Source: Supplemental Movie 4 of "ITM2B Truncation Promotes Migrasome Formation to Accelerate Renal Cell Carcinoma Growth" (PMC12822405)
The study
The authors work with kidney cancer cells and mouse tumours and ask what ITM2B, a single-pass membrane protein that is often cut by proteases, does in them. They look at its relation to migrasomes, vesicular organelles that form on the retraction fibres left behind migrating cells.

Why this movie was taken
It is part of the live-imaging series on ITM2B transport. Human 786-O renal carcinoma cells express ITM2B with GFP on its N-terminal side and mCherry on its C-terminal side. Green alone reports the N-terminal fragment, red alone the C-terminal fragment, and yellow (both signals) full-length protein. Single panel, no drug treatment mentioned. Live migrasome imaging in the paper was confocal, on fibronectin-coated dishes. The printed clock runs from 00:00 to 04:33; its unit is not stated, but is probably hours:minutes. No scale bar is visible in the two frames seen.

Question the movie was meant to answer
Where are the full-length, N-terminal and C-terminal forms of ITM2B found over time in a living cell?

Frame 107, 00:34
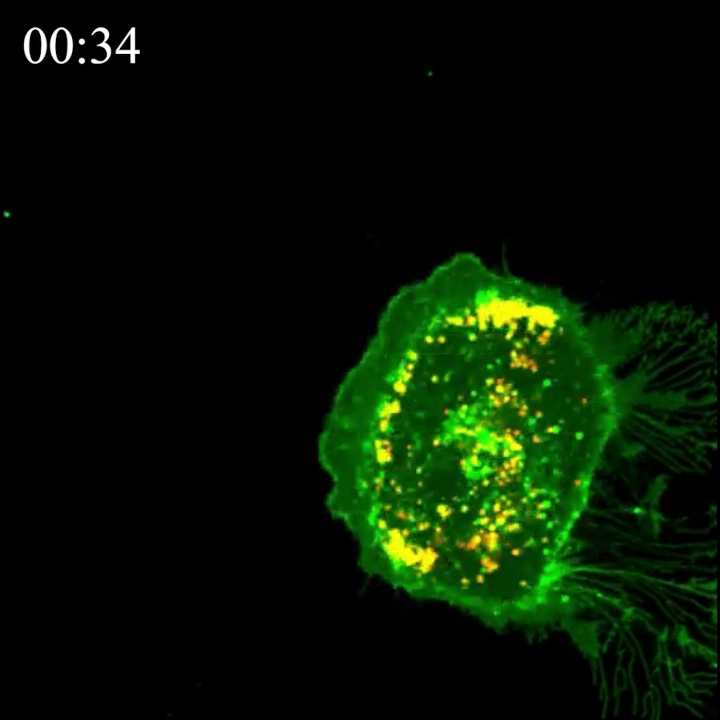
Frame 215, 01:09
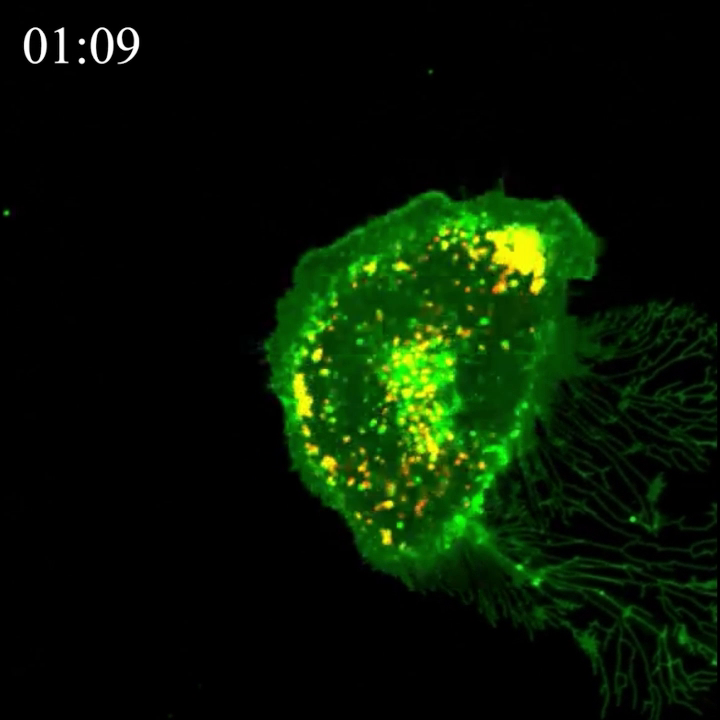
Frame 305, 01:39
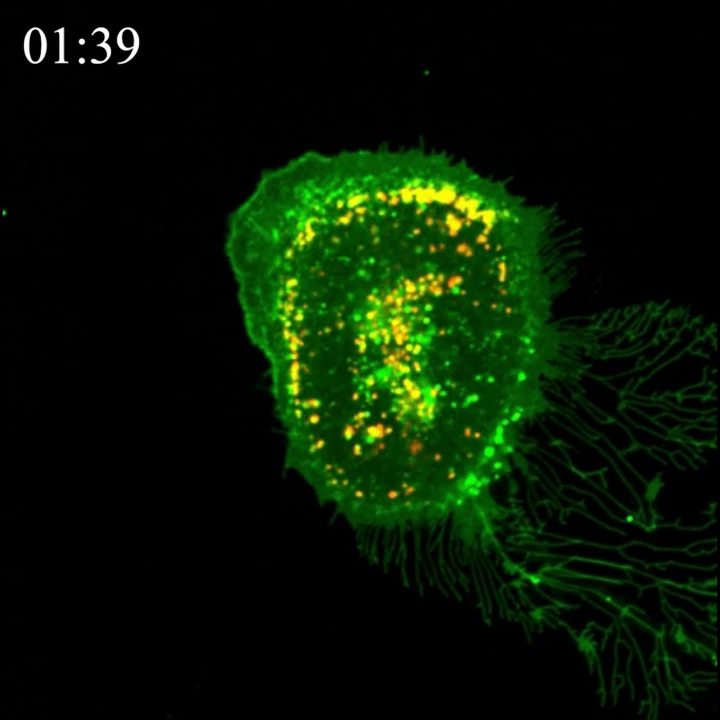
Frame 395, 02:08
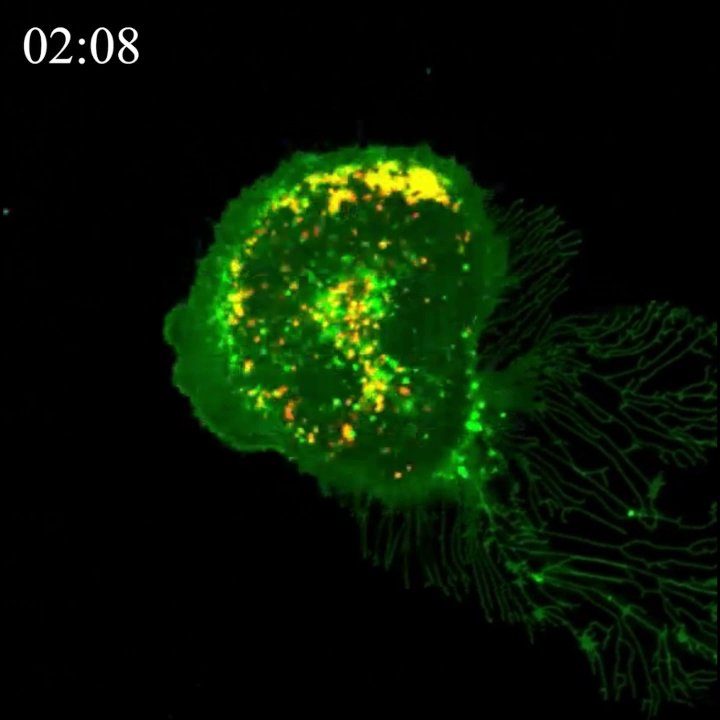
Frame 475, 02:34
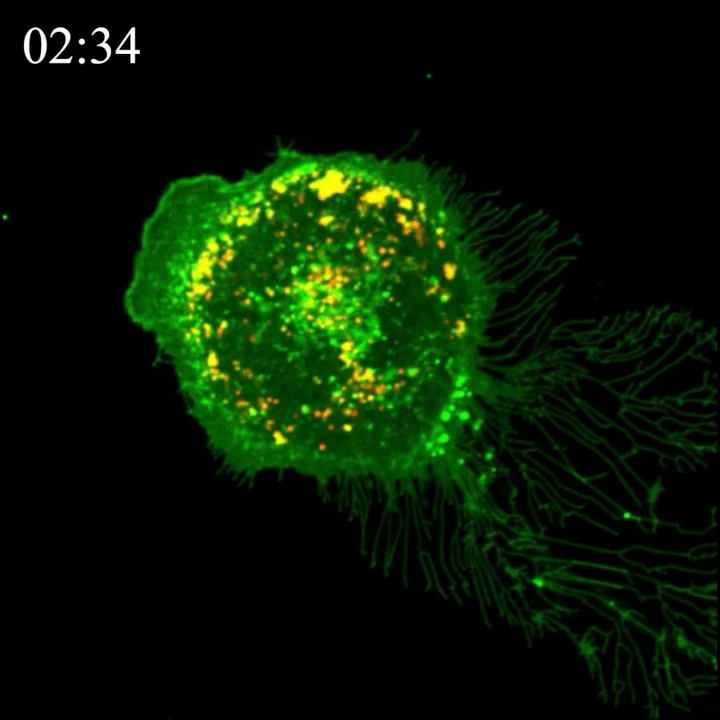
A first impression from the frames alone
Protrusion sweeps along the front repeatedly in the same rotational sense, then restarts at the upper end. The notes treat the turns as separate contests between lamellae. Across the sheets they line up as repeated sweeps. One runs from the upper flank (00:39-01:10) over the front shoulder (01:26-01:39) and leading side (01:49) to the lower corner (02:05-02:13). A second runs from the shoulder (02:20-02:43) to the lower corner (02:53-03:15). A third runs from the shoulder (03:31-03:46) down the leading side (03:54-04:02) to the lower corner (04:17-04:33). All three go counterclockwise as displayed, and each restart jumps back to the upper end. This could be a travelling actin/Rac excitation wave with a fixed handedness, or a lateral bias set by the anchored lower rear corner. There are exceptions: the lower lamella swings briefly back toward the leading side near 03:22, and two fronts sometimes coexist. With three sweeps in one cell, chance is possible.

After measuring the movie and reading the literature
Protrusion repeatedly travels around one cell's front
In one crawling kidney cancer cell the zone of outward growth slid sideways along the front three times in the same sense, about once an hour, but three other movements in the same film went the opposite way, so the cell has no fixed sense of rotation.

Stated first: there is no replicate cell, no actin or Rac reporter and no perturbation, so cause and handedness could not be tested. Everything below is one cell.

This 786-O cell leaves retraction fibres to the right and advances left. The first reader claimed that protrusion sweeps repeatedly along its front in one rotational sense. I made an edge-velocity kymograph from all 280 distinct images.

Seen: from about 1:18, three of three large protrusion bands run counterclockwise, as displayed, from the upper or upper-left front to the lower corner at about 1.7-2.3 degrees per minute. The middle band is split and weak (centroid fit 0.83 degrees per minute, r 0.52). Recurrence is about 65 minutes, from only two intervals. Directionality exceeds phase-randomised surrogates (p 0.002), in a window chosen after seeing the data. The sweeps are visible by eye.

Against the claim: three other episodes run clockwise. Two are lobes at 0:30-1:12, a period the reader took as the start of the first sweep; the third is at 3:10-3:27. Over the whole movie directional coherence falls to 0.14. A fixed sense is therefore not supported, and three alike sweeps could be chance. Absolute handedness is unreadable too, because Fig S3F shows the same cell flipped top to bottom, its panels matching flipped frames near 1:55 and 2:52. This match also fixes the clock as hours and minutes.

Best explanation, inferred: neighbouring lamellae compete, and as one spreads sideways and fades near the fibre-anchored corner another starts at the other end of the front. One zone is active in 216 of 266 time points. But in both hand-overs the new zone appears 6-8 minutes before the old one ends, so death of the old zone is not the trigger; gradual competition fits better. Whether the anchored corner biases the sense is untested. The ITM2B vesicle cluster correlates only weakly with the active zone (0.46 at best).

In the text passages, Fig 3, Fig S3 and supplementary legends that I read, the paper does not analyse the front. Fig 2B, the same construct, was not viewed. None of five opened movies shows a whole margin over time.

The nearest opened paper, PMC3305346, reports sideways-travelling protrusions in Dictyostelium, usually on alternating sides; PMC5436877 describes competing lamellipodia in melanoma cells on fibronectin. What is left is one slow example in a kidney cancer cell. The next test is edge kymographs of many cells of known orientation, scoring sweep sense against the side of the anchored corner.

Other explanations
(Not exclusive, so they do not sum to 100%.)
1. Intrinsic fixed-handed excitation wave, about 5%. For: three bands with the same sign of slope. Against: 3 of 6 episodes run clockwise. Absolute handedness is unreadable: Fig S3F shows this cell flipped top to bottom, its 0 and 57 min panels matching flipped frames near 1:55 and 2:52; which one is true is unknown.
2. Bias set by the anchored lower rear corner, about 25%. For: bands end on that side. Against: no perturbation, one geometry in one cell, and clockwise motion occurred while fibres and anchor were present.
3. Chance in the choice of sense, about 40%. For: three large sweeps, preceded by movement the other way; if each sense were equally likely, three alike arise 1 time in 4 (arithmetic). Against: nothing tested. The surrogate test shows propagation within the cell, not a preferred sense per sweep.
4. Segmentation, drift or splice artefact, under 3%. Sweeps are visible by eye, debris specks stay in place in the displayed frames, no splice seen.
5. ITM2B vesicle cluster paces the front, about 5%. For: weak correlation, maximum 0.46 with the cluster 8 min ahead. Against: after 1:30 the peripheral red signal stays at about 96-145 deg while protrusion swings over 141-258 deg; the correlation is broad.

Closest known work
Nearest opened: PMC3305346 (Dictyostelium). Its protrusion kymograph shows tilted streaks, lateral motion during protrusion, usually on alternating sides. Same: sideways travel along the front. Differs: minutes rather than an hour, alternating sides. It cites Dobereiner 2006, lateral membrane waves as a universal pattern of motile cells (seen only as a reference).
PMC5436877 (opened; model of melanoma cells on fibronectin posts): persistent, random or oscillatory lamellipodia, two competing out of phase through shared Rac/Rho. Same: exchange of dominance in a cancer cell on fibronectin. Differs: opposite ends, no sideways sweep.
PMC3110194 (opened): zigzag turns in microglia; cites rotating and oscillating Dictyostelium shapes and keratocyte lateral oscillation.
PMC6705860 (opened): biased ruffling zone sets microglial turns; 6 s and 2 min periods.
Abstract only: PMC7380942, PMC10014943 and PMC7929972, Rho-GTPase waves and oscillations.
Left as new: one example in a 786-O cell, with an hour-scale recurrence and three large sweeps alike. No 786-O edge-wave paper surfaced in one search.

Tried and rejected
First mask kept fibre bundles; replaced by a stricter opening, which still leaves a stub at the lower rear, so angles beyond about 300 deg are not used as evidence. One-sense-throughout: rejected (3 of 6 episodes clockwise; whole-movie coherence 0.14). Vesicle cluster as pacemaker: not supported. Other movies as replicates: unusable. Release of the new zone by death of the old: not supported, since 2 of 2 hand-overs overlap. Figure-to-movie mirroring was judged by eye, because figures are not available in the sandbox.

